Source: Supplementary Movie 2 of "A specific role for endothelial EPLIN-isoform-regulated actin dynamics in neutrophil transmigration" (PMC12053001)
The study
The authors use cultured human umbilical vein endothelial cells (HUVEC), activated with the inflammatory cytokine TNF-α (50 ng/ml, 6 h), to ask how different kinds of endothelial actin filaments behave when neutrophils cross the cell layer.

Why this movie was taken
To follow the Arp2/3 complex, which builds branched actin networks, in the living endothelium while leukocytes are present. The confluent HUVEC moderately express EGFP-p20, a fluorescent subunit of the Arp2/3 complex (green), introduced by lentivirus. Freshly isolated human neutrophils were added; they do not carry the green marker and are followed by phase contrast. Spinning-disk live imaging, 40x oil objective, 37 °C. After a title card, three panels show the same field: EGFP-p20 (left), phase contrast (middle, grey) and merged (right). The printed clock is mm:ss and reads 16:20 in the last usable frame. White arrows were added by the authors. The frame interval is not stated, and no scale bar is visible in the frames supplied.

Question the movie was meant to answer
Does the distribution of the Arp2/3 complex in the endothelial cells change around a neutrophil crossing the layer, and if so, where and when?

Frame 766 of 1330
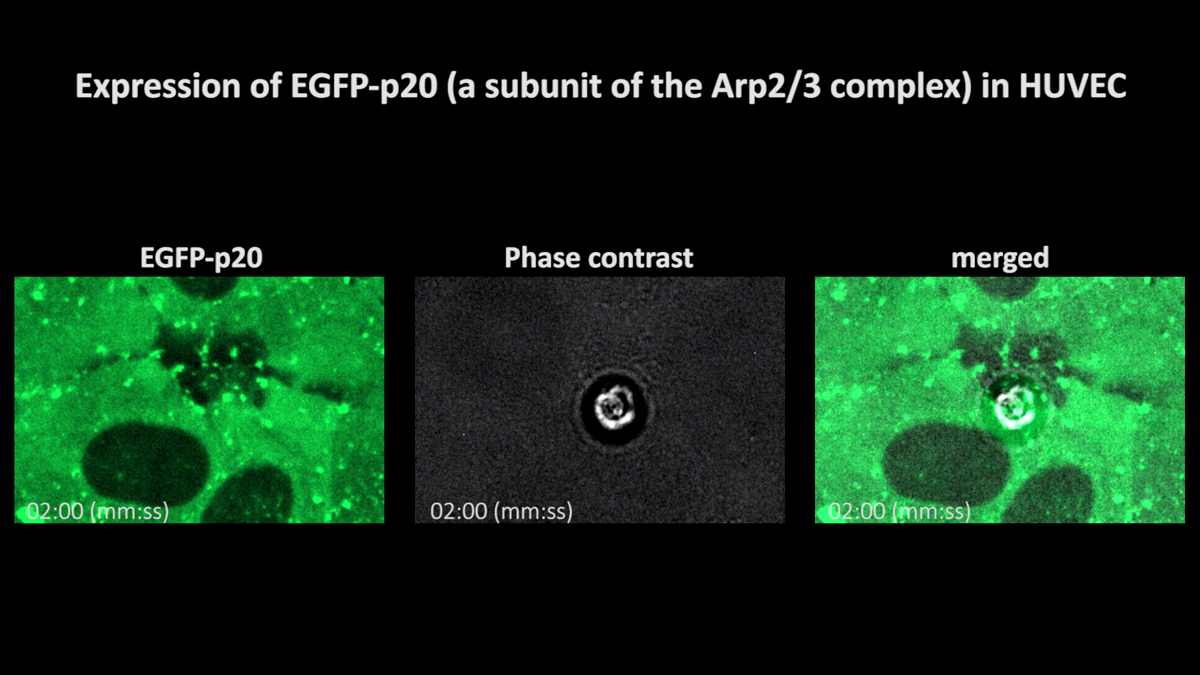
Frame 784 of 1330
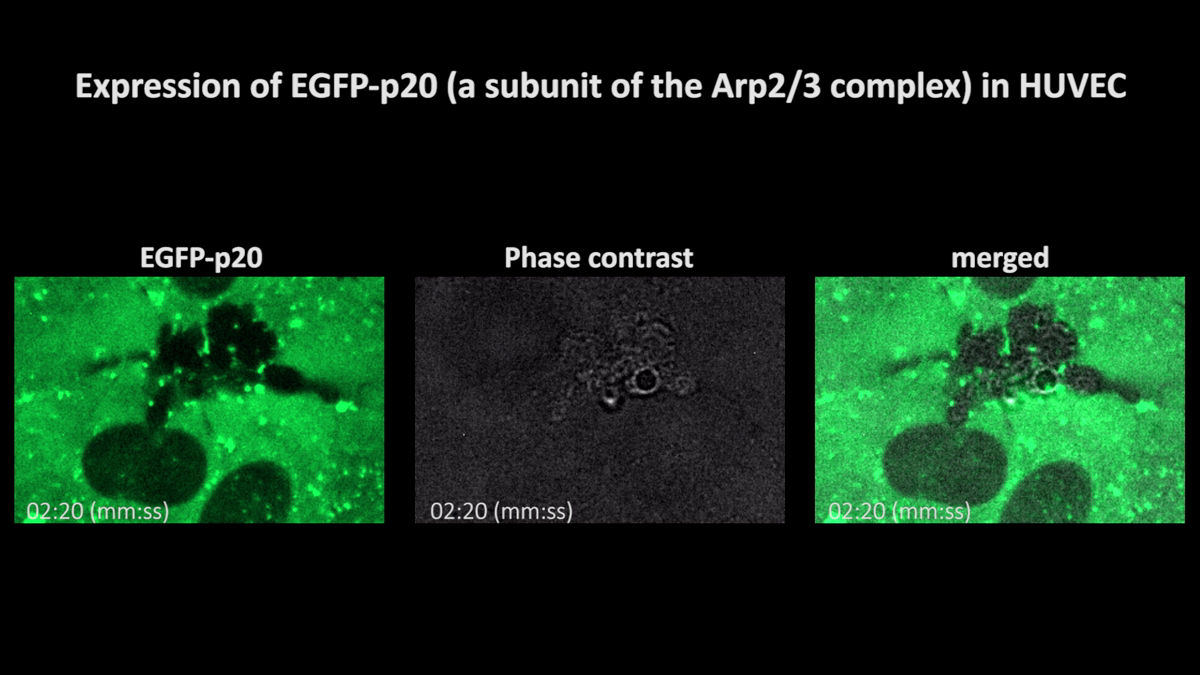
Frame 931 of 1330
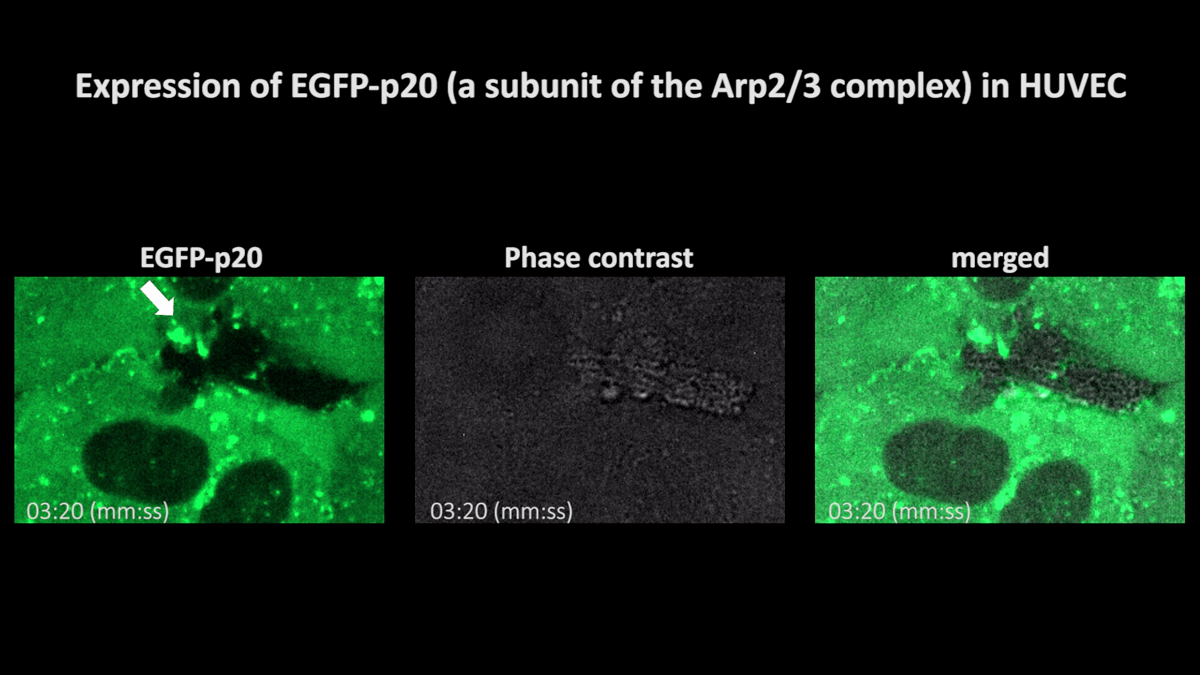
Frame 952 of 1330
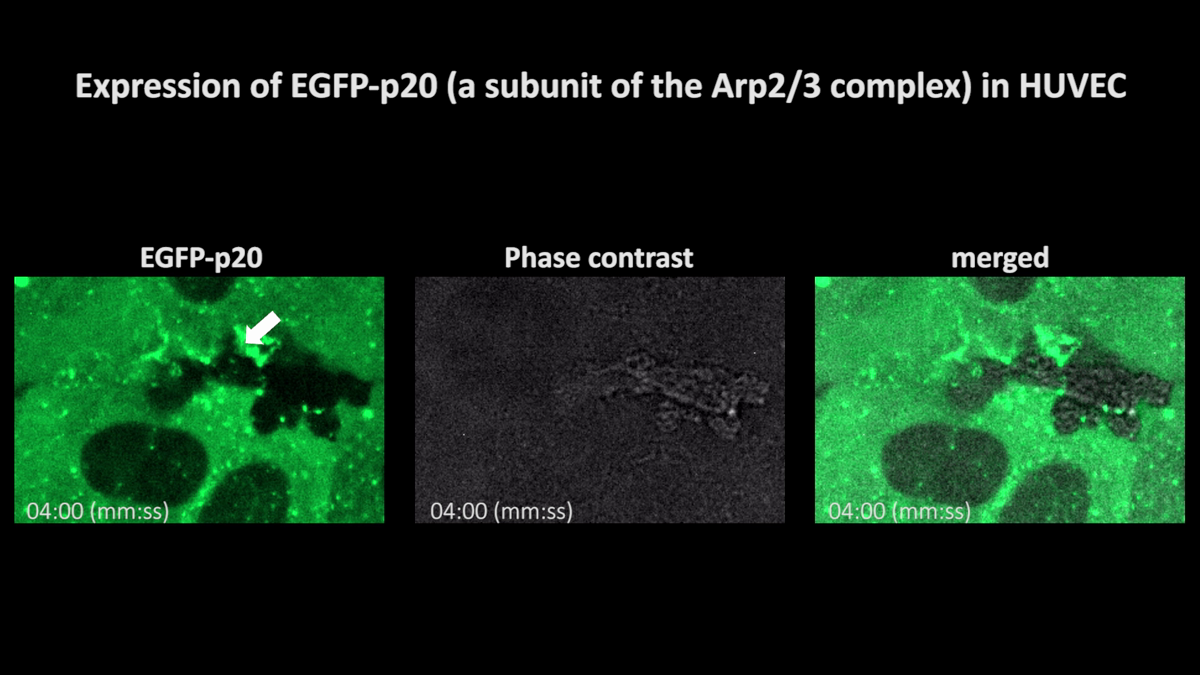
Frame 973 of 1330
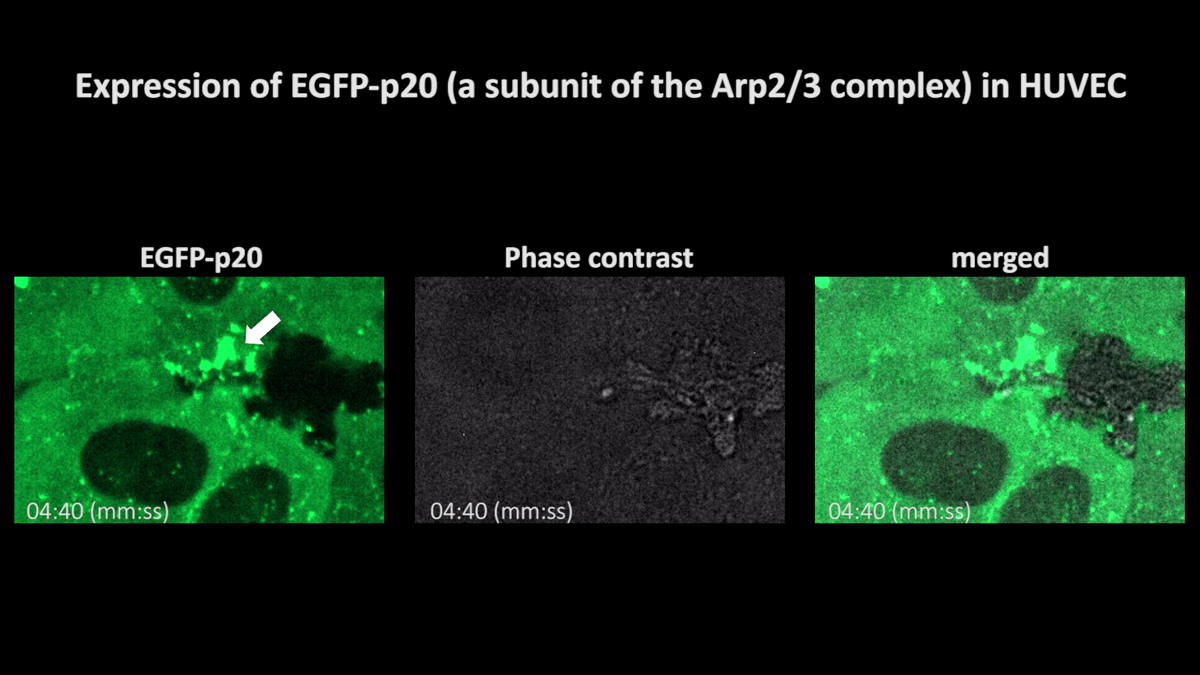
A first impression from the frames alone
Large Arp2/3 plaques come after passage, on vacated ground; opening shows only small separate foci. Seen: at 01:40–02:20 small foci line part of the gap margin, with no continuous rim. From 03:20 to 05:00 dense plaques form in turn along the upper edge, each growing and breaking up within tens of seconds and shifting after the retreating neutrophil. The neutrophil's advancing lobes gain no comparable signal. Inference: branched-actin protrusion serves resealing more than passage itself. Thicker or folded cytoplasm and a rim shorter than 20 s remain possible.

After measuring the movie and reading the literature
Branched-actin patches return behind a crossing neutrophil
In one filmed crossing, only small spots of the branched-actin marker appear while a neutrophil slips under the blood-vessel cells, and large patches appear on the ground it then leaves; the authors already report this, and similar patches sat at the same place before it arrived.

When a neutrophil crosses an endothelial layer, the endothelium must open and then reseal. What cannot be tested here comes first: this is one crossing in the only EGFP-p20 movie, with no inert marker, no Arp2/3 inhibition and 20 s between images. Cause and function stay open.

What is seen: the neutrophil's phase-bright body disappears between 02:00 and 02:20 while a p20-dark footprint spreads to about 85 um2. Phase outlines place the flattened neutrophil in it, so it is largely a footprint beneath the endothelium rather than an empty hole. During opening, plaques total at most 4.4 um2 and no continuous rim appears in 3 of 3 images. From 03:40 to 05:00 plaques total 9-18 um2, the largest 16.8, growing and breaking up between successive images. By 05:00, 90% of plaque area lies on formerly dark ground, against 16% by chance. Trailing margins are brighter than leading ones in 5 of 6 images from 03:20 to 05:00.

Several measurements narrow the claim. Equally large plaques sat at this junction at 00:00, before the neutrophil arrived, and the early plaques already lay on the future footprint more than its area predicts (0.38-0.92 against 0.29). Being on that ground is therefore not specific to resealing. From 02:20 to 03:00 the trailing bias is absent, and over the whole movie trailing wins in only 20 of 39 steps at the stricter threshold, with 11 against (29 and 7 at the looser one). At the looser threshold the total plaque area does not differ between opening and closure. The 05:00 comparison changes with the segmentation.

The safest statement is that junctional branched-actin protrusion is active beforehand, low while the neutrophil enters, and active again behind it. Whether the passage triggers the return or merely interrupts ordinary cycling is undecided. That it serves resealing more than passage is inferred from timing. In the other movie EPLIN-alpha forms a late plaque at the closing pore and EPLIN-beta a narrowing ring without one, which agrees but with different markers.

The finding is the authors' own. The text, Fig. 3A-B, the Fig. 7 scheme and the Movie 2 legend all describe small p20 structures or docking structures during passage and stronger protrusion afterwards. A sister paper reports JAIL resealing after transmigration with the same marker, and an earlier paper proposes ventral lamellipodia after RhoA-driven constriction. What is left as new is a few numbers from one event: real, but already published.

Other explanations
1. Ordinary TNF-driven JAIL cycling at a busy junction that the neutrophil chose and briefly interrupted: about 0.4 as a sufficient account. For: plaques at 00:00-01:20 already on the future footprint (0.38-0.92 vs 0.29 of area); patches elsewhere at 02:40-03:00; the paper calls closure a layer-wide junctional phenomenon. Against: trailing bias in 5 of 6 images at 03:20-05:00. It uses the same machinery as the best reading, so the two overlap.
2. Thicker or folded cytoplasm: about 0.1 as main cause. For: no inert marker, saturated display. Against: compact, short-lived, brighter than neighbouring cytosol.
3. A short-lived rim missed between images: about 0.15. Fig. 3A shows an intermediate opening stage off the 20 s grid with one focus and no rim.
4. Focus change or drift: about 0.03. Nuclei stay sharp and in place.

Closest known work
PMC12053001 (source, opened): same movie, same sequence, same conclusion. Left as new: only areas, the leading/trailing count and the overlap of early plaques with the later footprint, in one event.
PMC12454053 (opened, passages; same group): nearest other paper. EGFP-p20 with VE-cadherin-mCherry in TNF-treated HUVEC; crossing at gaps with p20-positive docking-like protrusions, then JAIL reseal the gap; gap/JAIL cycles. Differs: flow, dual marker; no leading/trailing comparison in the passages read.
PMC4737874 (opened, passages): RhoA pore constriction precedes ventral lamellipodia, suggested to restore junctions after crossing (citing Martinelli 2013). Differs: RhoA and F-actin, not Arp2/3.
PMC7815704 (JAIL review): seen in search, not opened. Martinelli 2013 and Abu Taha 2014: citations only; searches did not return them.

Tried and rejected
Threshold 1.6 x cytosol: at display saturation in early frames, missed visible plaques at 00:40; replaced by 1.3 and 1.45, which find the visible plaques at 00:00. Random-shift test as proof of specificity: rejected, because plaques before arrival also overlap the future footprint. Lead/trail difference as a rule for the whole movie: rejected (20 of 39). White arrows filled from the aligned merged panel (r 0.97). Phase value at 02:40 inflated by the drawn outline, ignored. A check output was cut after 05:20 at 1.45; a check covers the whole movie. First crop missed the top of the panel; redone.

